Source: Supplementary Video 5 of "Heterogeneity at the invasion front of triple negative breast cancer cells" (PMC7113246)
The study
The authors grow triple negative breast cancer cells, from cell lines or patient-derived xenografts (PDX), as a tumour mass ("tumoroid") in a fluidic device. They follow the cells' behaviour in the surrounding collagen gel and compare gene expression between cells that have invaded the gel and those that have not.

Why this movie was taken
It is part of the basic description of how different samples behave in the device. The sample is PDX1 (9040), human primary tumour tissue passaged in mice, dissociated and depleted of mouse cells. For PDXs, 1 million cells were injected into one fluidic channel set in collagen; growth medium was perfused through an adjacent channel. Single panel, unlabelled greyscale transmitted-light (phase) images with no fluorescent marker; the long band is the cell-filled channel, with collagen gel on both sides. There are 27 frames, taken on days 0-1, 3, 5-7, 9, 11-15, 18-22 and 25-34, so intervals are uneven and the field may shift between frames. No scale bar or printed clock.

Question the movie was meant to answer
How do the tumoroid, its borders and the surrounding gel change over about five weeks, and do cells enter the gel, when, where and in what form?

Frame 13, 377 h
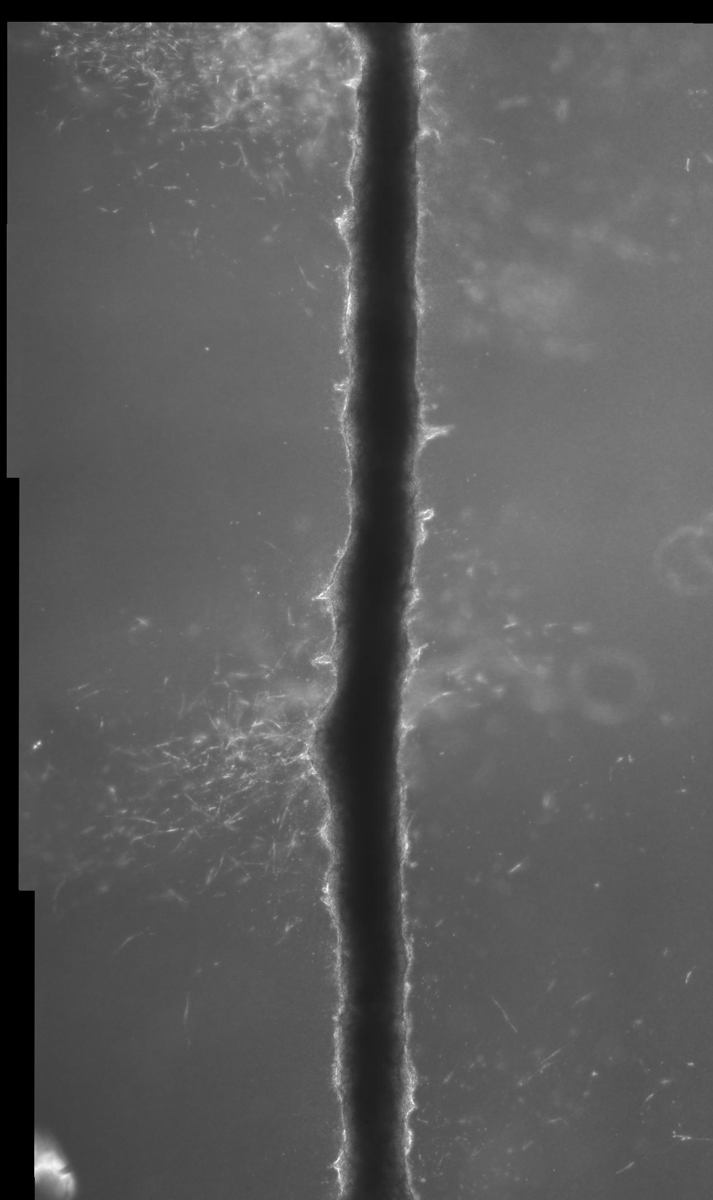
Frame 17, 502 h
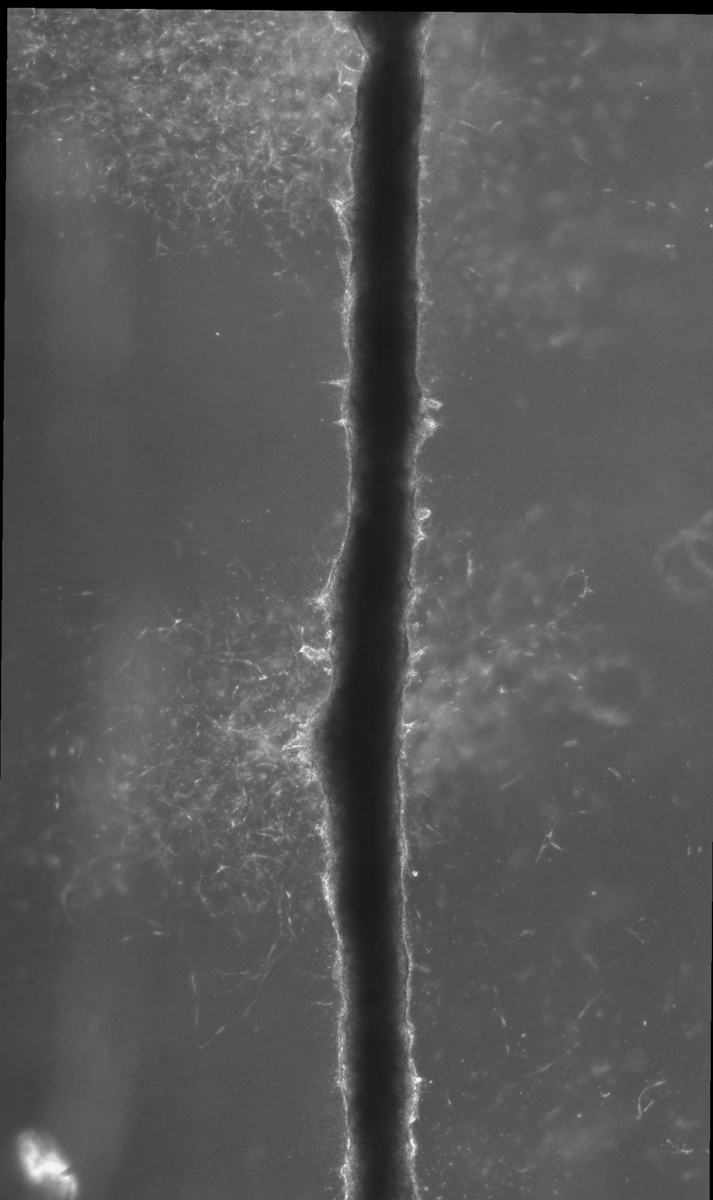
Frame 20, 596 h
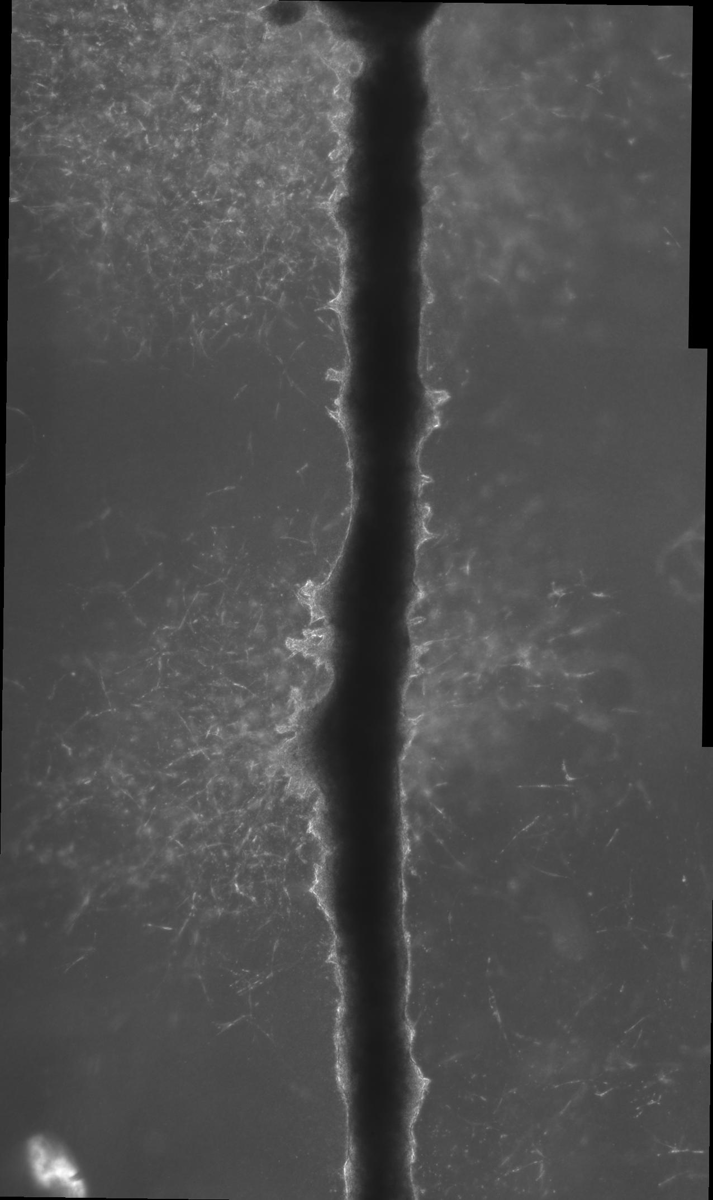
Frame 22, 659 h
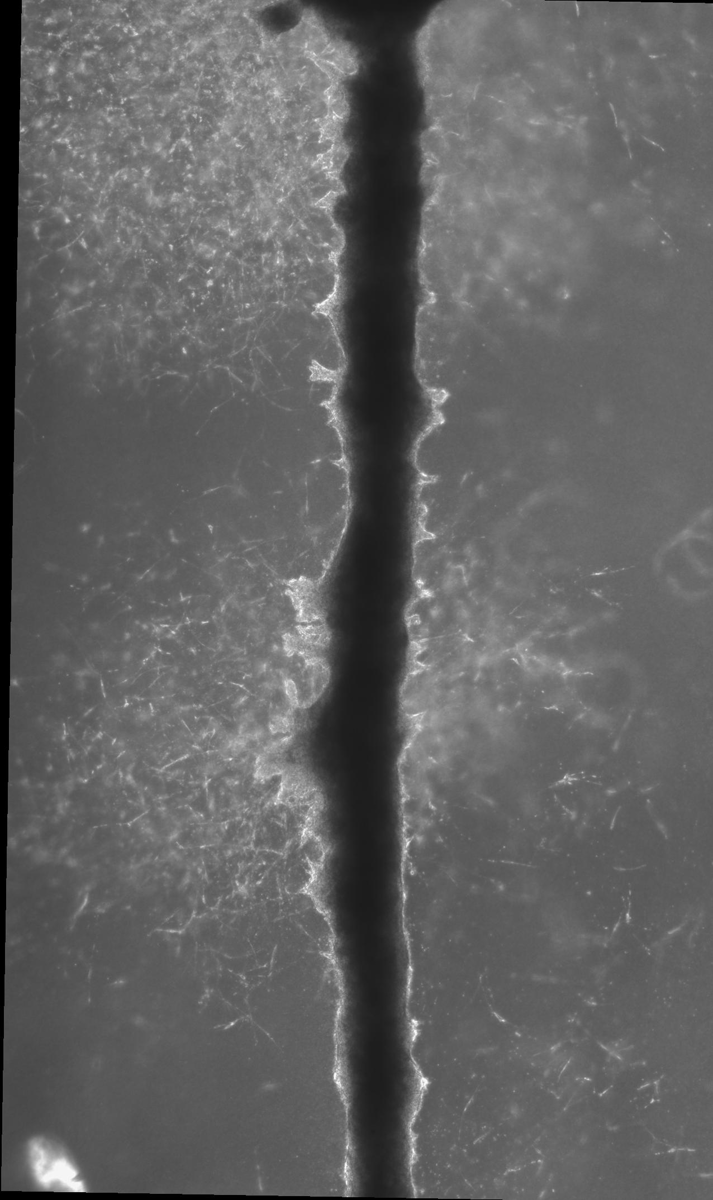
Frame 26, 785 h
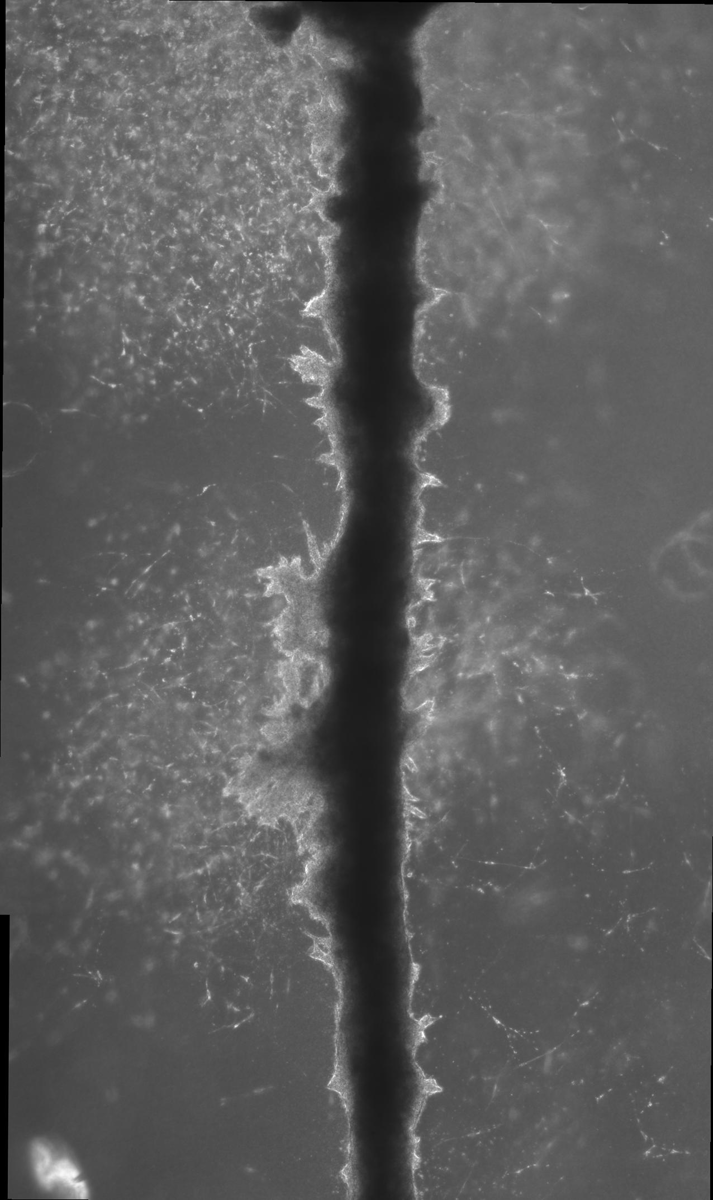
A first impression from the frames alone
Multicellular lobes also grow into gel that single cells have hardly entered. Seen: the spike of frame 13 becomes paired stubs by frame 15 and a rounded lobe by frames 26-27, facing gel with few cells throughout. A stub on the other border at nearly the same level flares into a toothed fan, at or just beyond the crowd's edge. This weakens the summary's idea that single pioneers must first prepare the collagen for cohesive outgrowth. Inference: collective and single-cell modes may be alternatives set locally, for example by adhesion strength or matrix confinement, with cohesive lobes arising where cells do not detach. The largest sheet still grows inside the fan, so both routes may exist.

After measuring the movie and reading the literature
Tumour bumps can start where few cells spread
In one patient-derived breast tumour grown in a collagen channel, two solid multicellular bumps began on edges facing gel with few visible single cells; one then thickened without reaching much further, and the other spread mostly after single cells had arrived nearby.

Cause and mechanism are untested here: the movie is single-plane and unlabelled, and no second PDX1 movie exists. What can be said is about order and place, in one device.

Two of two named outgrowths began where few single cells were visible. On the right border a bump at frames 9-11 becomes a spike at 13, gains a neighbouring stub by 15 and ends as a rounded lobe at 26-27. On the left, a stub at frames 13-17 becomes a toothed fan by 22-27. Nearby gel marks shift less than 10 px and the shapes persist, so this is not drift or focus.

The later history narrows the claim to one of two. The right lobe stays in cell-poor gel, but its tip is at x=453 in frame 13 and 452 in frame 27 while its area more than doubles; relative to a gel speck it gains roughly 6-12 px. It thickens more than it invades, as growth from behind would also give. The outline depends on threshold and breaks at stricter settings. The left tip moved about 45 px, mostly after frame 21, when cells had reached the gel in front: busy-pixel fraction about 0.01 at frames 15-16, 0.33 at 22, 0.53 at 27.

It is tempting to conclude that dispersed cells let buds extend. The evidence is divided. The left fan and the large left sheet fit, but the upper left border and the lower right border face dense crowds and carry mostly short stubs. A correlation over all border segments was weak and not significant (rho 0.15-0.19). I put this at 25%. The first reader's idea that cohesive and single-cell modes are local alternatives is not shown either, since both occur along the lower left border.

A few single cells had entered the right gel by frame 3, so sparse or out-of-plane pioneers are not excluded. The spindles might include residual mouse stroma despite depletion.

None of four other movies shows lobes facing cell-poor gel, though none is PDX1. The paper's own PDX1 sections show solid lobes, in nearly empty gel in some stains and with scattered spots in others, without comment; it names collective invasion only for HCC1937. Collective invasion without prior single-cell release is known in breast spheroids, and mixed modes in patient-derived organoids. What is left is a week-scale local example of a known behaviour. Labelled tumour cells followed in 3D with collagen imaging would test it.

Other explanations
1) Growth of the mass bulging outward rather than migration. For: the right lobe fills with little tip advance, the dark core edge behind it moves x=413 to 422, and Ki67-positive nuclei occur in PDX1 lobes. Against: a pointed spike came first, and the left fan is toothed. About 50% as a contributor to the right lobe. 2) Sparse or out-of-plane pioneers came first. For: few early cells at frames 3-5 and blurred cells on the right. Against: no crowd in front at bud start. About 30%, not excluded. 3) Two populations: residual mouse stromal spindles disperse and human carcinoma forms lobes. For: spindle shape; depletion is not purity. Against: Methods report magnetic depletion of mouse cells. About 20%, untested. 4) Wall shape or gel defects choose the site. For: the left wall is wavy in frame 1. Against: the right wall there is straight. About 20%. 5) Focus, drift or gain artefact: rejected; shapes persist over ten or more frames, and gel marks near the lobe shift about 9 px against about 45 px for the left tip.

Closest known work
Nearest, PMC6176993 (opened, passages): 4T1 and MMT breast spheroids begin with collective strands within 1-2 days in mouse fat pad, with similar collective invasion in collagen; detached single cells lie nearer strands than the main mass. Same: cohesive invasion need not follow single cells. Differs: mouse cell lines, days not weeks. PMC11315671 (opened, passages): head and neck organoids T1 and T8 combine both modes; T4 is collective, T5 single-cell. Same: modes coexist in patient-derived samples. Differs: tissue, no local timing. PMC5589910 (opened, passages): same device, prostate lines; passages seen do not describe lobes. PMC11161601 and PMC6109049 (abstracts only): collagen I drives collective breast invasion; collagen concentration alters individual versus collective invasion. LEFT AS NEW: only the week-scale local order in one TNBC PDX tumoroid.

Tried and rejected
First segmentation followed only the dark core and missed the bright outgrowths. The first edge script failed on missing values. The bin correlation was weak and its tracer unreliable in crowded rows; the texture measure itself did detect a visible crowd (left y 100-250: 0.12 at frame 9 to 0.60 at 27). Phase correlation on the core was not trusted because the core grows; gel specks and a ring were followed instead. Spike splitting was rejected by viewing frames 13-17. My first draft gave about 50% to dispersed cells helping extension; lowered to 25% because two crowded border stretches have mostly short stubs. A blind score of every outgrowth was not done.

